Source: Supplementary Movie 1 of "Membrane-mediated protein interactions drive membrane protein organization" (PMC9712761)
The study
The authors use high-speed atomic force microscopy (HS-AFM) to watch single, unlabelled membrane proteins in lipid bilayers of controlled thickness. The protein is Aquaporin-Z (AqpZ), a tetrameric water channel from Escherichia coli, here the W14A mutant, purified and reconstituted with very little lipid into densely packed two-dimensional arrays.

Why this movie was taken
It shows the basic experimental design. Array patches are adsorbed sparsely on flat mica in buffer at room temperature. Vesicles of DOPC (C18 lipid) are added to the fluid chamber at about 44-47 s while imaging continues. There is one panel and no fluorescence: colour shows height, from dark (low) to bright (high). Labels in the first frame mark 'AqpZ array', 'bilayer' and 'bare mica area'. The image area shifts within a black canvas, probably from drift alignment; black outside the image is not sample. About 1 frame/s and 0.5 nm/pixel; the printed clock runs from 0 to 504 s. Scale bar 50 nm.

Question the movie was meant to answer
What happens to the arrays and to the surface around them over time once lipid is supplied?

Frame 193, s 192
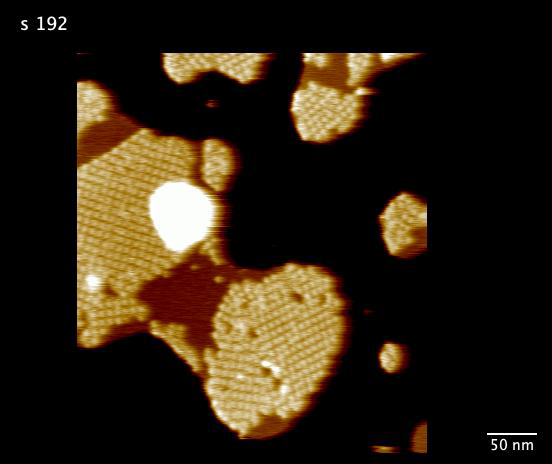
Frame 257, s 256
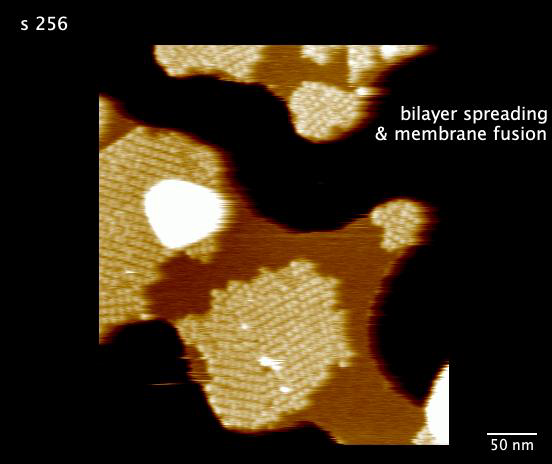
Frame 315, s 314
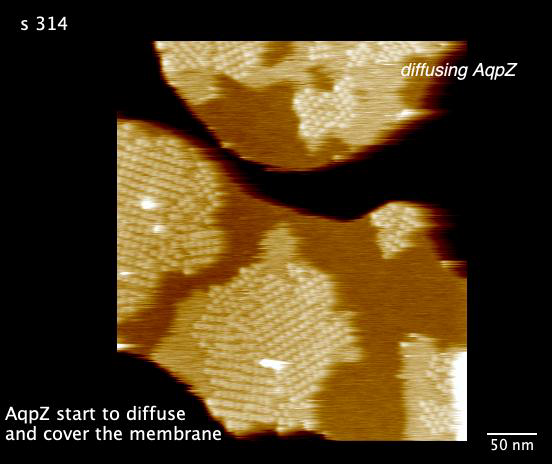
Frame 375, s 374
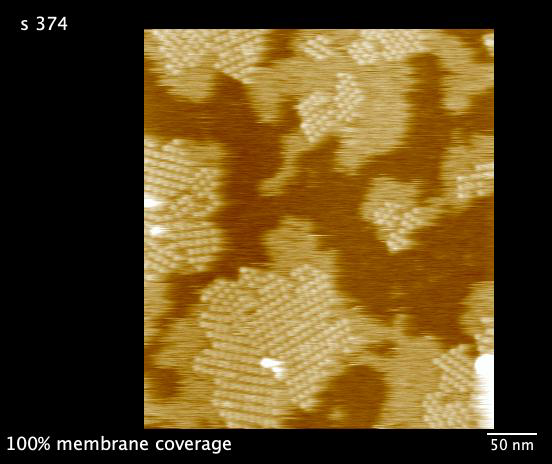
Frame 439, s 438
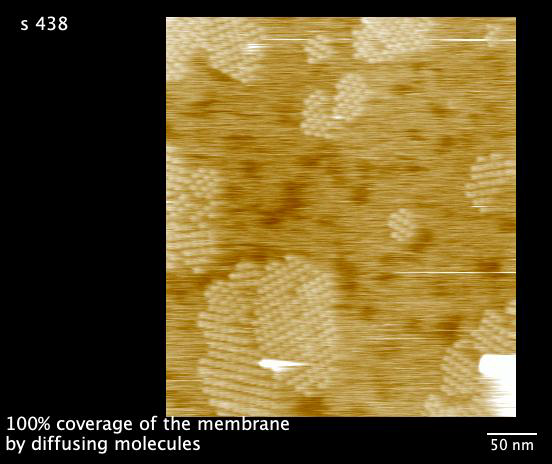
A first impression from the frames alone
Mobile AqpZ stays in sharply bordered zones for about 100 s, then homogenizes within about 10 s through a patchy, labyrinth-like stage. Seen: from about 275 s, streaky protein-height zones lie beside smooth low bilayer with sharp borders. These borders survive closure of the last mica gap (363-365 s) and are still present at 374-378 s. By 385-388 s the whole field is an irregular mosaic of low and high patches, and the low area then shrinks. Known: a mobile population with a sharp border implies something confines it, such as attraction, a lipid-composition boundary or high density. Inference: AqpZ may cross from two-phase (dense fluid plus dilute) to one-phase behaviour when a control variable passes a threshold. Candidates are lipid composition, tension and total protein. An alternative is that the zones were lipid domains whose lipids finally mixed. Lattices survive throughout, so three states (ordered, dense fluid, dispersed) may exist. Slow protein influx from outside is a simpler competitor.

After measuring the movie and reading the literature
Mobile water-channel zones hold sharp borders, then fill
In the one recording that shows it, loosened water-channel proteins stayed crowded in sharp-edged zones beside nearly empty membrane for about 100 seconds, then, after the last hole in the membrane closed, protein signal leaked into the empty areas, sped up suddenly, and filled them in patches over about a minute.

This is one event in one movie; no other movie of the paper that I opened covers this stage (0 of 5).

Fresh lipid spreads between islands of crystalline AqpZ. From about frame 275 some protein becomes mobile: crystal rows are lost and the scan shows streaks at nearly protein height. This mobile protein does not simply leak away. It stays in zones whose borders are nearly as steep as a crystal edge, beside bilayer that is close to empty. The zones persist through closure of the last bare gap at about frame 365, and the open area has two well-separated height levels.

What follows is less sudden than first described. In an area chosen on earlier frames, raised pixels go from 2% to 12% between frames 356 and 378, then 31% by 383-388. The high fraction of the open area creeps from 0.23 to about 0.33, accelerates at about frame 379, and passes 0.58 at frame 390. A mosaic of high and low patches appears. The field is near uniform only by about 450-460.

Is one phase dissolving into another? The tests go both ways. If fixed protein had just mixed, zones should lose much of what gaps gain. Zones lose little area (under 0.1) while gaps gain 0.46-0.78, and lattice loss seems to pay for only part. That favours extra supply, or AFM averaging that makes fast molecules look like more coverage. Against pure filling, zone interiors selected independently drop by about 20-27 units, some 10% of lattice height, just as filling accelerates, then partly recover. So zones were somewhat higher before than after, and the first reader's refuting condition is not met. Filling does not cross the frame from one side; it starts near old borders and from isolated patches.

The missing tests are protein counts, diffusion on each side of a border, and a wider field. Without them the cause is untested: cohesion, sluggish crowding or a barrier could each hold a border for about 100 s, and sealing is only earlier in time. Lipid domains are unlikely, since all lipids are fluid C18:1 species.

The source paper shows the zones and plots the plateau and steep rise, reading them as diffusion into new bilayer equilibrating in about 50 s. In what I read it does not discuss the sharp borders, the leak and acceleration, the mosaic or the zone drop. The event is real and mostly already plotted; the phase-transition reading stays open, at about one in five.

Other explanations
1. Dense-fluid/dilute coexistence losing its line tension to become one phase (about 22%). For: two stable levels, lattice-like border steepness, mosaic with rising low level, late loss of bimodality, and a zone drop of about 20-27 units at the acceleration in independently selected interiors, so the first reader's refuting condition (zones no denser than later) is not met. Against: the drop is small and not monotone (-54 then -40 then -71), apparent protein is not conserved in the window, no control variable was measured, n = 1.

2. Apparent coverage from AFM averaging, tip dilation or peak-holding of fast molecules (about 18%). For: the paper says diffusing molecules are recorded as an averaged height; arrays covered <5% of the mica, and Movies 2-5 show only 1-8% of open pixels above half height (rough masks). Literal 100% coverage must then be local, temporary or apparent. Line-to-line correlation in zones falls 0.34 to 0.19, compatible with faster motion. Against: along-scan correlation at 12 px does not lengthen (0.38; later 0.29-0.39 to frame 450, but 0.46 at 450-480).

3. Unfused boundary or lipid barrier that opens (about 7%). For: leak follows sealing. Against: borders move and extend fingers before sealing.

4. Lipid domains (about 2%): all lipids are C18:1 (DOPC/DOPE/DOPS 8:1:1 plus DOPC), fluid at room temperature.

5. Drift, splice or colour-scale change (about 1%): registration, frame differences and lattice level are steady at 366-400; the zone drop persists with same-row lattice reference.

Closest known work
Nearest, opened: PMC9712761 (source). Same movie, same coverage plateau and jump plotted. Left as not discussed there: about 100 s of sharp borders, leak then acceleration, patchy stage, small zone drop. PMC12412613 (FocA/GlpF HS-AFM, 2025; opened at keyword passages): same lipid-addition design, lipid-dependent clustering, and an argument that an inclusion dissolves when line tension falls to zero; the passages read show clusters, not a sharp mobile zone turning into a filled field. By search-result abstract only: PMC6255864 (height spectroscopy, a method for density and diffusion), PMC11009411 (hydrophobic mismatch organising designed proteins), PMC6316292 (theory of mesoscopic domains). A search for glass-like crowded membrane diffusion by HS-AFM found no match in this open subset.

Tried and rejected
Homogenisation complete within 10 s: rejected. Purely abrupt onset: rejected; leak grows from about frames 364-372. Empty side at 0.5-1%: replaced by about 2% with independent selection. Pure conserved mixing: not supported under a linear reading of height. Pure filling with zones unchanged: not supported either; zones drop by 20-27 units. One-sided front inside the frame: not seen. Longer scan streaks: not seen to frame 450, slightly longer at 450-480. Lattice masks that took in zone edges were redone. Slower dynamics inside zones before the change (1-s frame correlation 0.21 to 0.05): suggestive only, selected on the early frames, border motion may leak in. Frames 480-505 not used for levels: lattice level drops there. Rough automatic masks in other movies: Movie 6 value not relied on.

